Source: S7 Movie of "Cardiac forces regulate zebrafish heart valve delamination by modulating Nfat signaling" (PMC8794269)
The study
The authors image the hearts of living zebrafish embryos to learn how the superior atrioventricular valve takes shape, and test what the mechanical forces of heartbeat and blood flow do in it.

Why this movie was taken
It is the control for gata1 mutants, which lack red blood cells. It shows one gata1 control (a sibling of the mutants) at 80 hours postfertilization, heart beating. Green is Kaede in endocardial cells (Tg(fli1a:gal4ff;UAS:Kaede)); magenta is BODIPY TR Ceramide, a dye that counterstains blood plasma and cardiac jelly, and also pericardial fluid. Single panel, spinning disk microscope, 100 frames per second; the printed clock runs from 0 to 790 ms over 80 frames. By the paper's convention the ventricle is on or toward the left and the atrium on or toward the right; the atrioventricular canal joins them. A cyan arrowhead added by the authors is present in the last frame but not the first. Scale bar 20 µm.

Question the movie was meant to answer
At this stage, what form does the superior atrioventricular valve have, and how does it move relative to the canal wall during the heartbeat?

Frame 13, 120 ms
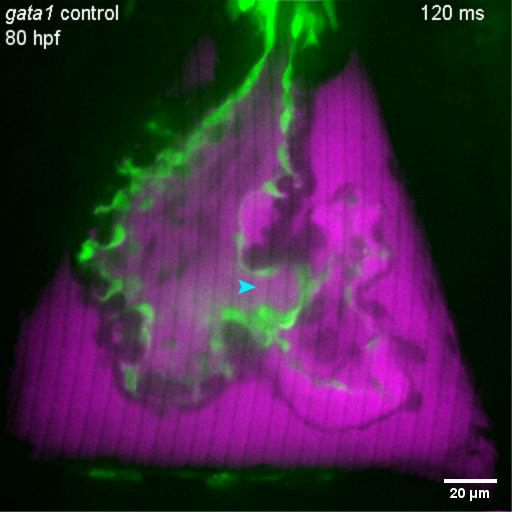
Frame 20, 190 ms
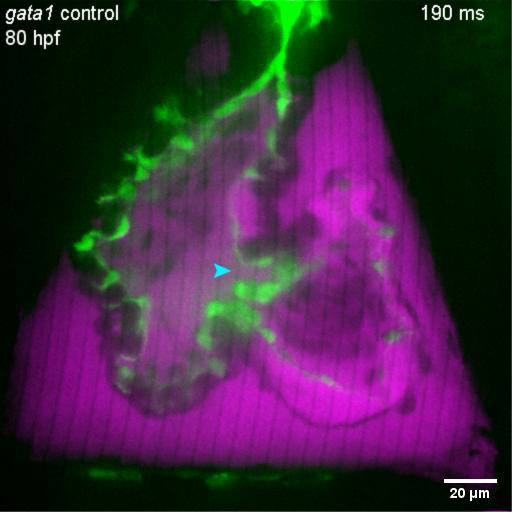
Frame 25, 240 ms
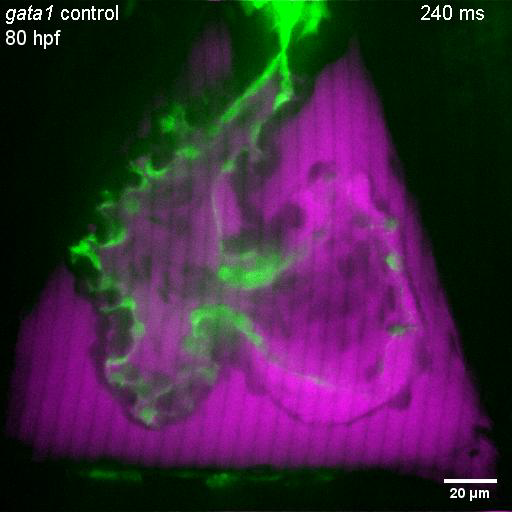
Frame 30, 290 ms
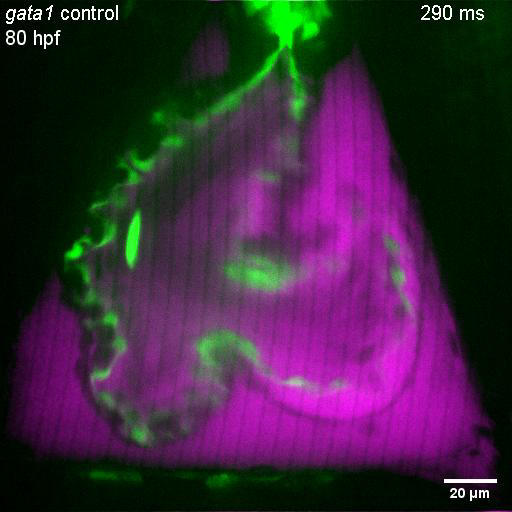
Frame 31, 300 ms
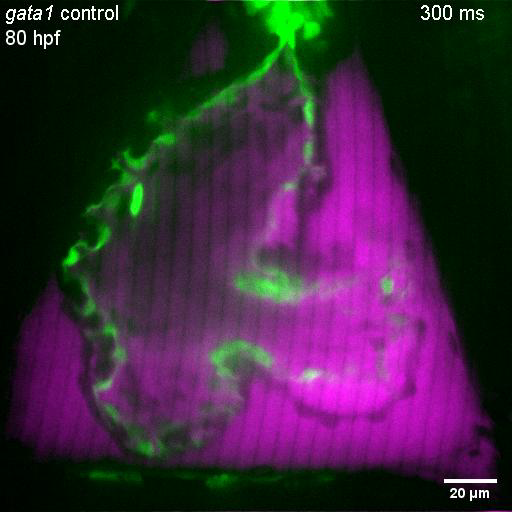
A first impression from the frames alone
The ventricle looks narrowest at canal level after its outlet has closed and its inlet has opened, not at the end of ejection. Seen: after the outflow neck pinches shut (150 and 470 ms), the canal and the neighbouring ventricular wall move roughly 6-10 µm further into the ventricular lumen. The valve opens during this shift, the apex descends only a few micrometres, and the outer wall hardly moves. By 240-270 and 560-600 ms the lumen looks narrower at canal level than at 150 or 470 ms. Established: a ventricle with an open inlet and closed outlet should gain volume. Inference: the full atrium may push the canal into the relaxing ventricle, so the canal slides over standing blood and part of the 'early filling' is displacement. Alternatively, the ventricle changes shape or twists out of the plane. This weakens the notes' simple passive-filling reading.

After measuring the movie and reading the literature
Relaxing ventricle looks smaller before it fills
In one optical slice of one beating fish embryo heart, in both beats measured, the ventricle's cavity loses about a fifth of its area just after its exit shuts, and blood then flows in; a change of shape or motion through the slice is more likely than a true loss of volume, but this was not tested in 3D.

What could not be tested comes first: there is no 3D volume of this beat, so a change in slice area cannot be turned into a change in volume.

Within that limit the first reader's observation is real, in one heart and 2 of 2 beats. I outlined the lumen at frame 16, when the outlet walls have just met, and followed it by optical flow. Area holds near 4220 µm² until frame 18, then falls to 3832 at frame 20 and 3366 at frame 24, a loss of 20%. The second beat matches, and an outline drawn at frame 28 and run backward shows the same fall. Jittering the outline hardly changes it.

Two details differ from the first description. The fall begins before the inlet opens: 8-9% is gone while the leaflets still touch. And it is not mainly at canal level: beside the outlet the cavity halves in width, the canal corridor narrows by about a tenth, and the apex grows slightly.

If both ports are truly closed, blood cannot have left, so the lost area has gone out of plane. Upper-lumen texture drifts toward the apex then (beat 1), and sharp detail at the base turns to blur. I favour shape change and/or motion through the slice, at about 72%; the two cannot be divided here.

The canal sliding over standing blood fits only the first part. Before opening, the lip does outrun the blood. After opening, a red-cell-rich front crosses 30 µm in about 40 ms in both beats, while the lip moves 2.6 µm. One bright cell in the S6 sham heart behaves alike: 33 px against 5 px. Against this, frame-to-frame correlation did not confirm the fast flow, and the paper's klf2+/+ example at 98 hpf scores no flow outside atrial systole. Whether the growing atrium pushes the wall is untested.

Other hearts give weak support. The dip has the same direction in 3 of 3 measured, but outlines there disagree by more than the dip, S3 and S8 rise first, and S6 sham loses only 2.5-3% before its valve opens.

The figures and passages I read do not report it; S12 Fig shows this heart as one still. PMC8284633 already describes regional, rotational relaxation at 3 dpf. What is left as new is a small timing detail, and mainly a warning against reading volume from one slice. Gated 3D volumes would settle it.

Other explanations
1. Canal slides over standing blood, so early filling is mostly displacement: about 12% as main account. For: the superior lip advances 11.7 µm; during frames 16-21 it outruns mid-lumen blood, which moves only 1-2 px per frame. Against: after opening, a dark, red-cell-rich front crosses x=230 to x=150 (30 µm) between frames 22 and 26, and 54 and 58 (2 of 2 beats; weak contrast at the two far positions in beat 2), while the lip moves 7 px (2.6 µm) in frames 22-28. In S6 sham one bright cell (1 of 1 tracked) moves 33 px inward in frames 24-30 while the lip moves 5 px. Caveat: frame-to-frame correlation failed to confirm a fast flow (r about 0.5, shifts of 1-9 px in frames 23-27), and a front in one slice could partly be blood moving through the plane.

2. The growing atrium pushes the shared wall: possible contributor (30-40%), untested. The atrial outline grows from 1143 to 2260 µm² over frames 16-28 (one hand outline). The largest narrowing is beside the outlet, not at the canal.

3. Late ejection through an outlet open out of plane: about 12%. In-plane outlet shut from frame 16; upper-lumen texture moves away from it in beat 1.

4. Tracking or display artefact: under 4%. Forward, backward, jittered and second-beat traces agree.

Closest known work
PMC8284633 (opened by keyword), nearest: at 3 dpf, contraction is strongest near the apex, relaxation beside the AV canal, relaxation spreads in a rotational manner toward the atrium, and segment velocity vectors rotate. Same: regional, rotational relaxation, enough to make one slice mislead. Left as new: a late in-plane area minimum after the outlet closes, partly while both ports look shut, in one heart.
PMC8221393 (opened by keyword): 3D chamber volumes at 2-5 dpf, atrium and ventricle roughly inverse, and a 2D slice-area plot. The passages read do not treat early relaxation.
PMC4328963 (abstract only): human AV plane as a piston in diastolic filling; different species and method.
PMC13312083 (abstract only): 4D tracking of cardiomyocyte nuclei in embryonic zebrafish; would be a direct test.

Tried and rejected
First optical-flow run returned nothing; rerun at half resolution. Blood velocity in the canal corridor by correlation: usable while the valve is shut, not after opening. First automatic track of the bright cell in S6 locked onto wall tissue; redone with tight windows around hand-placed positions and the arrow masked, so it depends on hand placement. In S3 and S8 the dip is small, the outlet state is unclear, and S8 area rises before it falls (3138 at frame 22, 3230 at 23, 3015 at 27) and ends above its start at frame 42 (3193); S3 also rises about 1% first. These are weak support.

